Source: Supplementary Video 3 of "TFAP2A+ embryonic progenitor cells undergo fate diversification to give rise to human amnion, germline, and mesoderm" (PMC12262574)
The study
The authors culture human pluripotent stem cells in a 2D model called GiMO. Single cells are plated at low density on Geltrex, a basement membrane extract; about 3 h later the E8 medium is replaced with E8 containing 4% Geltrex (the overlay). No BMP4 is added. They use imaging and single-cell RNA sequencing to follow early human lineage differentiation and test the role of BMP receptor signalling.

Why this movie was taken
To follow TFAP2A, a transcription factor often used as a marker of amnion and trophoblast, in live cells. The cells are UCLA2 human embryonic stem cells with P2A-TdTomato inserted at the end of one TFAP2A allele. Red is TdTomato, which reports TFAP2A expression but not where the TFAP2A protein sits in the cell. Single panel, no inhibitor mentioned. Spinning disk confocal, 10x objective, merged z-stack (25 planes), one frame every 20 min. The printed clock (h:min:s) runs from 4 to 52 h, apparently counted from the overlay. No scale bar is visible.

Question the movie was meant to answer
When does the TFAP2A reporter become visible, in which cells, and how does its signal behave over time?

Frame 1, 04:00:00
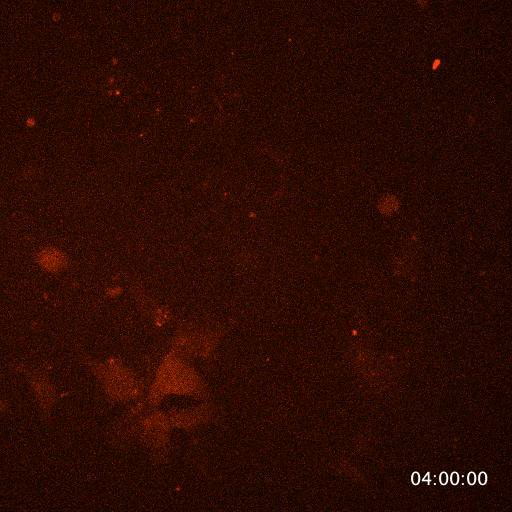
The system is a sparse culture of primed human pluripotent stem cells, attached to basement membrane extract and now about four hours under a dilute Geltrex overlay. In other work, such cells reattach, divide into small epithelial colonies and polarise when matrix is added, and BMP signalling through SMAD1/5 can push them toward amnion-like fates, with TFAP2A among the early genes induced. No BMP4 is supplied here, so any induction would have to come from signals the cells make themselves, or from the medium or matrix. When the tagged TFAP2A allele is translated, the P2A sequence releases TdTomato as a separate protein that can fill the cell. It must mature before it glows and it is long-lived, so it lags behind TFAP2A switching on and would outlast its switching off.

At this point the reporter is close to background nearly everywhere, and cells without it cannot be seen. A loose group of spread, angular cells carries a weak, diffuse signal, and a couple of rounded cells are similarly faint. These may be cells with low TFAP2A expression, TdTomato carried over from before plating, or autofluorescence. The small, sharp bright specks are more likely dead cells or fragments than early responders.

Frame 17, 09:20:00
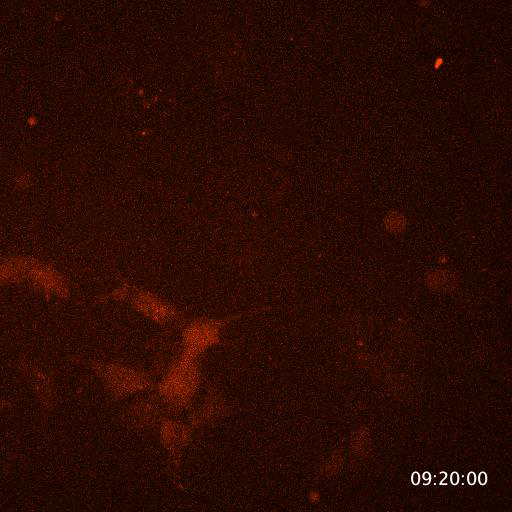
The cells are alive, cycling and moving on the matrix, but TFAP2A has not clearly switched on across the culture. One of the rounded cells noted earlier was in mitosis: by 5 h it has become two similar round daughters, which flatten within about 40 min and then stretch into elongated, closely apposed cells. Both daughters keep a similar weak signal, as expected if they share the mother's soluble TdTomato, though autofluorescence would divide the same way. The other rounded cell stays round for over 5 h, too long for normal mitosis, so it is probably poorly attached or dying.

In the loose group, cells narrow, extend thin processes and shift against their neighbours, suggesting active migration and early contact-making rather than a settled epithelium. A few look slightly brighter. That could be early reporter accumulation, but cells that contract and thicken also concentrate the same TdTomato in the merged stack, so induction is not yet established.

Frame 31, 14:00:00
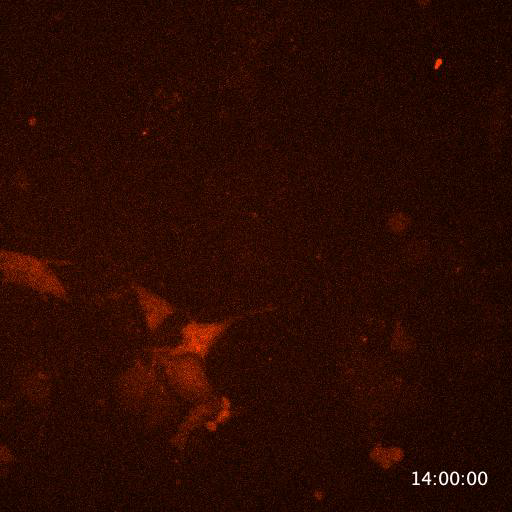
TFAP2A induction is still not evident across the culture, but the cells in the loose group now differ from one another. The star-shaped cell with the long process nearly doubles its peak signal between about 09:20 and 13:20 without an obvious reduction in its footprint. This favours TdTomato accumulation over concentration by contraction alone, although thickening is not excluded. Its neighbours below spread into broad, thin cells that touch along distinct borders and stay dimmer. These reporter-visible cells behave as motile cells exchanging contacts; any compact colony of reporter-negative cells would be invisible here.

Two shape changes are quick. Between 13:20 and 14:00 a brighter, lobed body appears at the end of the curved cell below the group, probably a contracting or blebbing cell, possibly dying. Over the same 40 min, faint spread material across the field, two separate bodies at 10:40 that have come together by 12:00, draws into a compact, lobed form. Retraction or division could explain it, and its sudden brightening is better explained by thickening than by new reporter synthesis. The persistently round cell remains faint, again arguing against mitosis.

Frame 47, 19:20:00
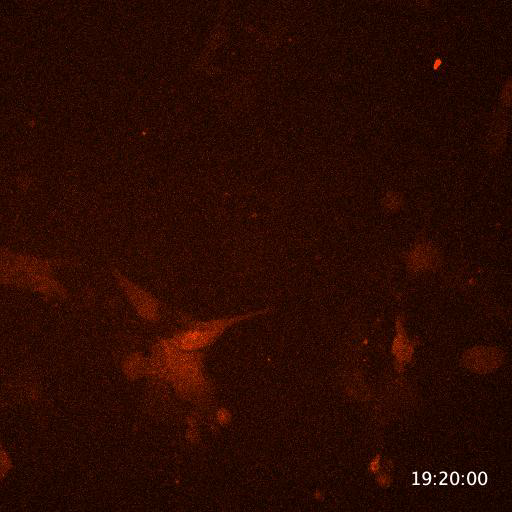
Loss of fluorescent cells and the first faint signs of new ones now overlap, but strong TFAP2A induction is still absent. The curved cell below the group breaks into separate round bodies by 15:00, and these dim over the next four hours, as expected of apoptosis. The compact two-lobed cell also becomes a blebbed cluster and shrinks to remnants, so death now explains it better than the division I considered earlier.

The star-shaped cell stops brightening and is somewhat dimmer by 19:20 as it elongates, but the signal summed over it and its contact margin holds about steady while the bright area grows. Its TdTomato is therefore mostly thinning out over a larger footprint, with neither clear gain nor clear loss. The large cell beyond the group also fades. The star-shaped cell and the neighbour below press together, and the dim cell beside them draws in, probably tightening contacts.

Across the field, a spindle-shaped cell, a diffuse rounded cell and a broad oval cell gradually become more visible over several hours. This could be early, low-level reporter accumulation, although thickening or movement into view could contribute.

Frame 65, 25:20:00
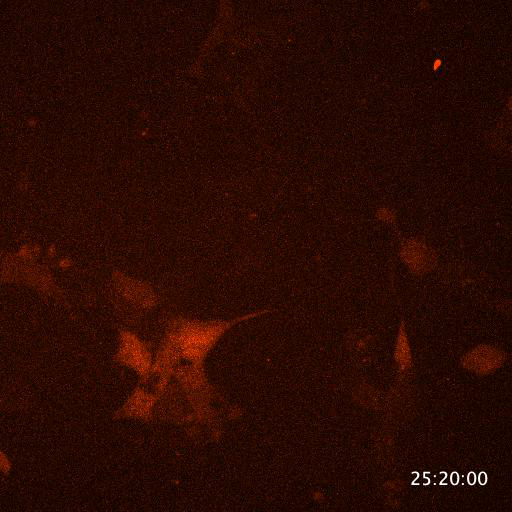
The loose group is reorganising into a small network of contacting cells, and reporter gain there is still modest. From 20:20 the cell beside the star-shaped cell and a second body below it become distinct, and by 22:20 four bodies meet around a dark gap. The second body could be a daughter or a neighbour becoming visible; no mitotic figure is seen. By 25:20 both are angular and brighter, joined by narrow bridges. The dark gaps may be open matrix or reporter-negative cells.

The neighbour below compacts and brightens at 22:20, then dims as it spreads within an hour, so shape still drives much of the signal. The star-shaped cell, however, regains brightness while broad, so its earlier dimming was not a lasting decline; slow TFAP2A-driven TdTomato accumulation is plausible.

Across the field, the oval cell brightens only slightly. Around 24:20, round bodies appear along the large cell beyond the group, probably blebbing or fragments from a dying cell, while older apoptotic remnants fade.

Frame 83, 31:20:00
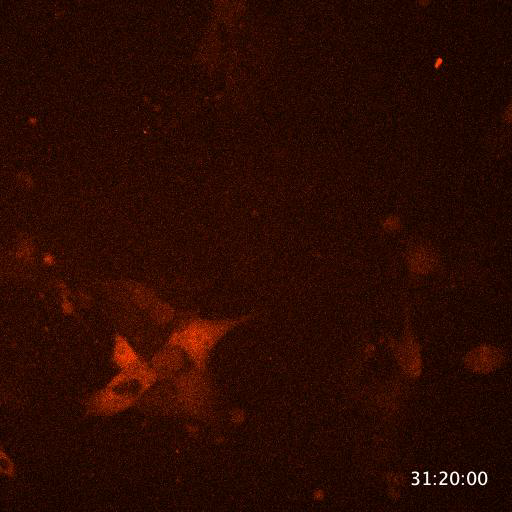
The reporter-visible group is consolidating, and TFAP2A reporter now rises in more than one of its cells, though still locally. The cell beside the star-shaped cell and the second body below it join into a continuous band around a dark oval by 26:20-27:20. Between 25:40 and 31:20 the band's summed signal rises by roughly half while its footprint also grows, which favours TdTomato accumulation over thickening alone and leaves it about as bright as the star-shaped cell. Because the oval keeps a sharp outline for about five hours while its borders move, a chance gap in the matrix is less likely. It may be a reporter-negative cell, a vacuole or an enclosed space; the two bodies could even be parts of one cell. A bright cell at the field edge again shows a dark centre.

The dim cell above the group resolves into two similar lobes by 28:00, possibly a division though no clear rounding precedes it; by 30:00 they lie in line, reaching toward the star-shaped cell. The large cell beyond the group loses its spread body between 28:20 and 29:20, leaving round fragments, which supports death. Across the field, the spindle-shaped cell broadens and dims as it spreads, while the oval cell barely changes, so there is still no coordinated switch-on.

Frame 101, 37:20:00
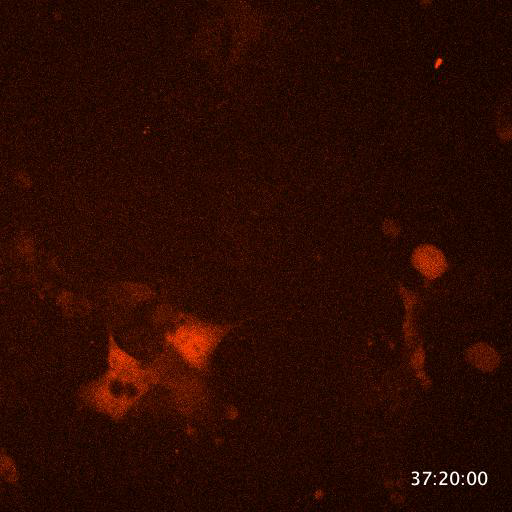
Two divisions, one completed, one starting, show that the reporter-visible cells are still cycling, while the star-shaped cell begins a marked TFAP2A reporter gain. Across the field, the spindle-shaped cell rounds from 34:00 into a smooth sphere at 34:40 and cleaves into two equal round daughters by 35:00. They flatten together within 20 min and stretch into a thin strand, one daughter probably climbing away from the other. The oval cell rounds at 33:00 and looks two-lobed by 33:20, then settles back into one smooth oval. This may be a cleavage that failed, or daughters lying over each other. The diffuse rounded cell turns angular by 36:20 and becomes a smooth, bright sphere within an hour, so it may be entering mitosis too, although detachment before death remains possible.

The star-shaped cell shortens its long process but its bright footprint enlarges, and its summed signal rises by about half between 35:20 and 37:20. Thickening cannot explain a gain in both area and brightness, so TdTomato accumulation is likely.

The band edges up only slightly. The waist between it and the body above fills in by about 34:20, leaving at most a faint boundary, so one cell or two tightly overlapping cells remain possible. The enclosed dark oval resolves into two round spaces parted by a thin septum by about 36:20. Remodelling vacuoles or a dividing reporter-negative cell would both fit.

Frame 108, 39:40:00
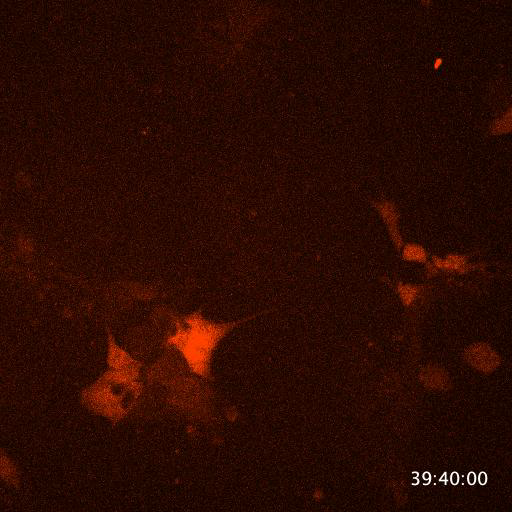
A second reporter-positive cell across the field completes division, so TdTomato does not mark cells that have left the cycle. The smooth sphere becomes two touching bodies by 37:40, favouring the mitotic reading over detachment before death. Both inherit similar signal. One daughter stays compact while the other spreads into a ragged, branched shape and dims in its thin parts. Their summed signal does not fall as they flatten, so rounding was not the only source of the mother's brightness and some reporter gain is likely. The small faint body beside them gives way to a strand by 38:20-38:40, either that cell stretching or a daughter's process.

The strand left by the 35:00 division thins through its middle as its ends become a triangular body and a dim oval one, most likely the two daughters moving apart. The triangular one keeps its signal while the other spreads and dims.

The star-shaped cell is now the brightest. It re-extends its long process, and its summed signal rises by a further 40% or more while its bright footprint grows, which strengthens TFAP2A-driven TdTomato accumulation over compaction. About half of its brightest region is already at the display limit, so the gain is underestimated. The band cell draws back from its neighbour and dims slightly, and its dark spaces become irregular, so the gain remains cell-specific.

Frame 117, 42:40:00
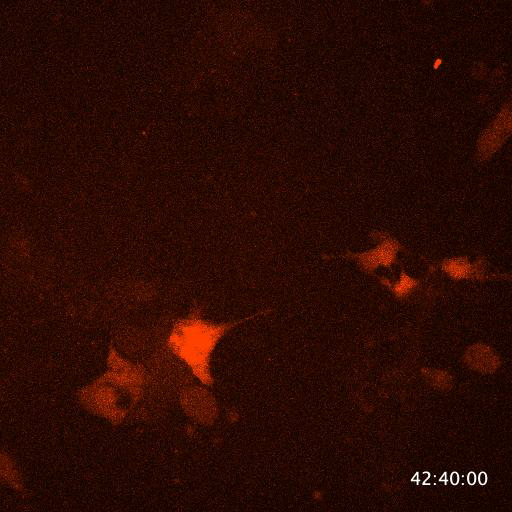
TFAP2A reporter is strongest in the star-shaped cell, but a second site of gain is emerging among the recently divided cells across the field. The star-shaped cell's dark notches largely fill in while its long process persists and its bright footprint still grows, consistent with continued TdTomato accumulation; most of its body reaches the display limit by about 41:00. The triangular cell's summed signal rises well over half between 39:40 and 42:20, and the spread daughter's peak also rises. The band cell dims without rounding up, so this close neighbour does not follow either of them.

The compact daughter of the recent division loses its round outline between 40:00 and 40:40. The strand beside it gives way to a broader body with a long process reaching the opposite way from its sister, so the daughter has probably respread, alone or overlapping a neighbour. Fine bridges link it to its sister and the triangular cell around dark spaces, but the sister compacts and the bridge to it has faded by 42:40, so these contacts look transient.

Between 42:00 and 42:40, the broad dim cell below the star-shaped cell draws into a smooth oval. Retraction or early mitotic rounding would fit. A dim elongated cell also moves in from the edge.

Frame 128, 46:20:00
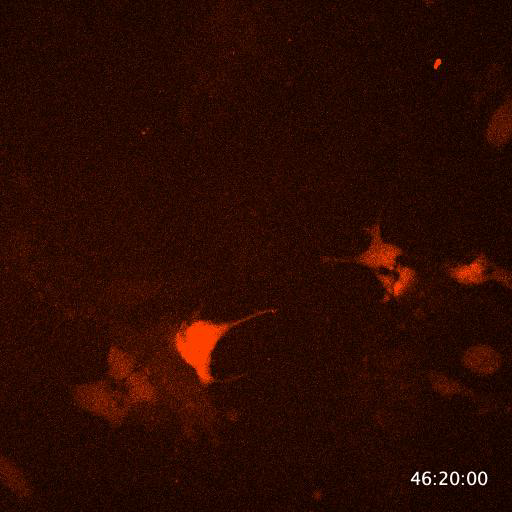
TFAP2A reporter now rises clearly in the cells across the field, while the star-shaped cell keeps strong TdTomato and its long process, and by 46:20 adds a thin new one from its base. With that cell's body at the display limit, further gain cannot be judged, but the persistence fits sustained expression or the stability of TdTomato. The respread daughter and the triangular cell touching it together gain roughly 40% in summed signal between 42:20 and 46:20. Their sister near the edge gains about half while it spreads, so accumulation explains these cells better than compaction.

The neighbouring band cell is probably not a single cell. Its upper part rounds into a discrete body by 44:40, and two similar bodies occupy its place 20 min later, then spread. Division is likely, although a hidden boundary opening is possible. The dark spaces shrink to a cleft as the bodies rearrange, and the signal stays low. The smooth oval below the star-shaped cell loses its outline by about 44:00 without resolving into two daughters, so retraction now seems likelier than mitosis.

The respread daughter withdraws its side process, sends one out at right angles by 44:40, then re-extends sideways as that one shortens, suggesting exploratory protrusion. Its contact with the triangular cell persists, so not all these contacts were transient.

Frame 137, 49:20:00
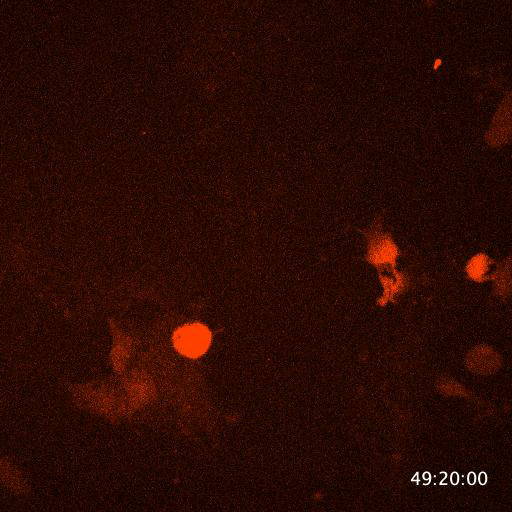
The cell with the strongest TFAP2A reporter stops exploring and rounds up, most likely to enter mitosis. By 48:00 the star-shaped cell has sent a thin, arched extension toward the upper body of the neighbouring group. Its edge on that side is pierced by round dark gaps, which could be vacuoles or holes in a thin, ruffling margin. The extension is largely lost by 48:40, while the long process persists. Within the next 40 min the whole cell becomes a smooth sphere with only a short, thin strand left, like a retraction fibre. The smooth outline and lack of blebs favour mitosis over apoptosis, but detachment remains possible until daughters appear. Its TdTomato stays strong, and saturation prevents judging any further gain.

The neighbouring group spreads and its cleft closes without brightening. Across the field, the respread daughter swaps its sideways process for an upward one by 48:00, then compacts, still touching the triangular cell. Its sister, which has drifted toward the edge beside a dimmer cell, also rounds, though less smoothly. These cells keep rising modestly in summed as well as peak signal, so compaction is not the whole cause of their brightness.

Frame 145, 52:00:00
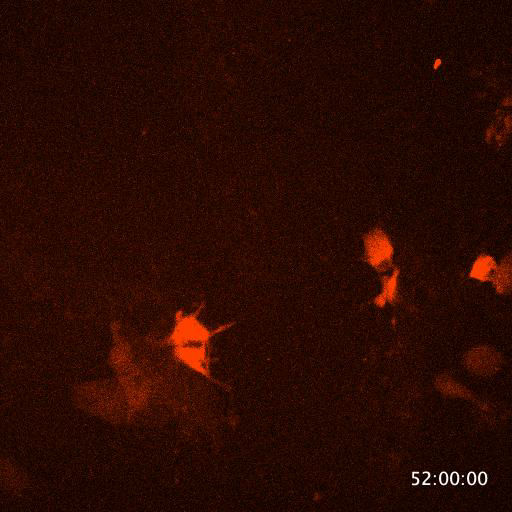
The cell with the strongest TFAP2A reporter divides, confirming that its rounding was mitotic and that high reporter expression is compatible with cycling. The sphere persists at 49:40, is deeply furrowed at 50:00 and forms two touching bodies by 50:20, and its daughters begin respreading within another 20 min. Thin processes radiate from the pair by 51:40, and a dark gap between them narrows to a slit by 52:00, probably the cleft between still-apposed sisters. Both are similarly bright, as expected from sharing stable TdTomato; the saturated signal cannot show whether synthesis continues.

The neighbouring group stays dim. Strong reporter is not confined to the dividing cell, however: across the field, the contacting pair and the sister near the edge now have peaks close to the display limit. By 52 h high TFAP2A reporter therefore occupies at least two separate sites, without a coordinated switch-on in this field.

The upper cell of the contacting pair extends a forked process at 49:40, withdraws it by 50:20 and compacts, while the triangular cell below it sends out a thin process by 51:20. The sister near the edge turns angular without dividing, and another, dim edge cell becomes patchy, possibly vacuolating or dying.

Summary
Sparse human pluripotent cells attach to matrix, divide and migrate beneath a Geltrex overlay. No BMP4 is added, so any induction probably depends on signals from the cells, medium or matrix. In other work, amnion differentiation of such cells under a matrix overlay without added BMP4 is stochastic and incomplete, and TFAP2A is an early-to-intermediate BMP-responding gene [PMC11272160]. TdTomato matures after TFAP2A is expressed and persists, so its brightness is a delayed, cumulative readout.

At 4 h a few cells carry weak signal. One rounded cell divides by 5 h, while others fragment between about 14 and 19 h, probably by apoptosis, and another dies at 28-29 h. The star-shaped cell nearly doubles in brightness between about 9 and 13 h, then holds. From about 24 to 37 h the band-shaped neighbour gains, then fades. The star-shaped cell climbs steeply from about 36 h, reaches the display limit by about 41 h, rounds by 49:20 and divides by 50:20. Across the field, one cell divides at 35:00 and another by 37:40; one likely daughter of the first and both of the second gain signal and are bright by 52 h. Reporter gain is therefore uneven and unsynchronised.

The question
The movie answers this partly. Weak signal at 04:00 could be low expression, carryover or autofluorescence, so true onset is unresolved. The first clear gain is in the star-shaped cell at about 9-13 h. Its summed signal then rises at least 2.6-fold between 35:20 and 43:00 while its bright footprint also grows, so TFAP2A-driven accumulation, not thickening alone, explains it. The band nearly doubles between 23:40 and 37:40, then loses about a third of its summed signal by 52 h. Three cells across the field rise from about 37-40 h. Signal thus starts at different times in different cells and does not rise in all. Negative cells are invisible, so the responding fraction is unknown. Stable TdTomato and saturation hide any later fall in TFAP2A in the brightest cells, and cell identity cannot be assigned.

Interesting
First, reporter-positive cells keep dividing: at 35:00, 37:40, probably 45:00, and the brightest cell at 50:00-50:20. High accumulated reporter is therefore compatible with cycling; I am confident of three of these divisions, less so of ongoing TFAP2A expression. Lineage tracking with a short-lived TFAP2A reporter and a cell-cycle sensor would test whether expression persists in daughters.

Second, close neighbours take different courses: the band is about as bright as the star-shaped cell at 31 h, but fades as the star-shaped cell climbs. Sharing TdTomato between daughters cannot lower its total, so slower synthesis with turnover, some bleaching, or spreading below detection could explain the fall. Unequal BMP response or prior cell state are possible causes. Confidence in the difference is high and in its cause low. Live SMAD1/5 signalling reporters, BMP receptor inhibition and a constitutive marker correcting for thickness would help.

Third, the band surrounds a dark oval that becomes two round spaces by 37:20 and largely closes by 49:20. It could be vacuoles, enclosed spaces or reporter-negative cells. A companion brightfield recording shows reporter-negative, vacuolated regions and cells packed tightly against reporter-positive ones, so the last is realistic, but my confidence in any one is low. Membrane, nuclear and fluid-phase dyes, with apical markers such as podocalyxin, would discriminate.

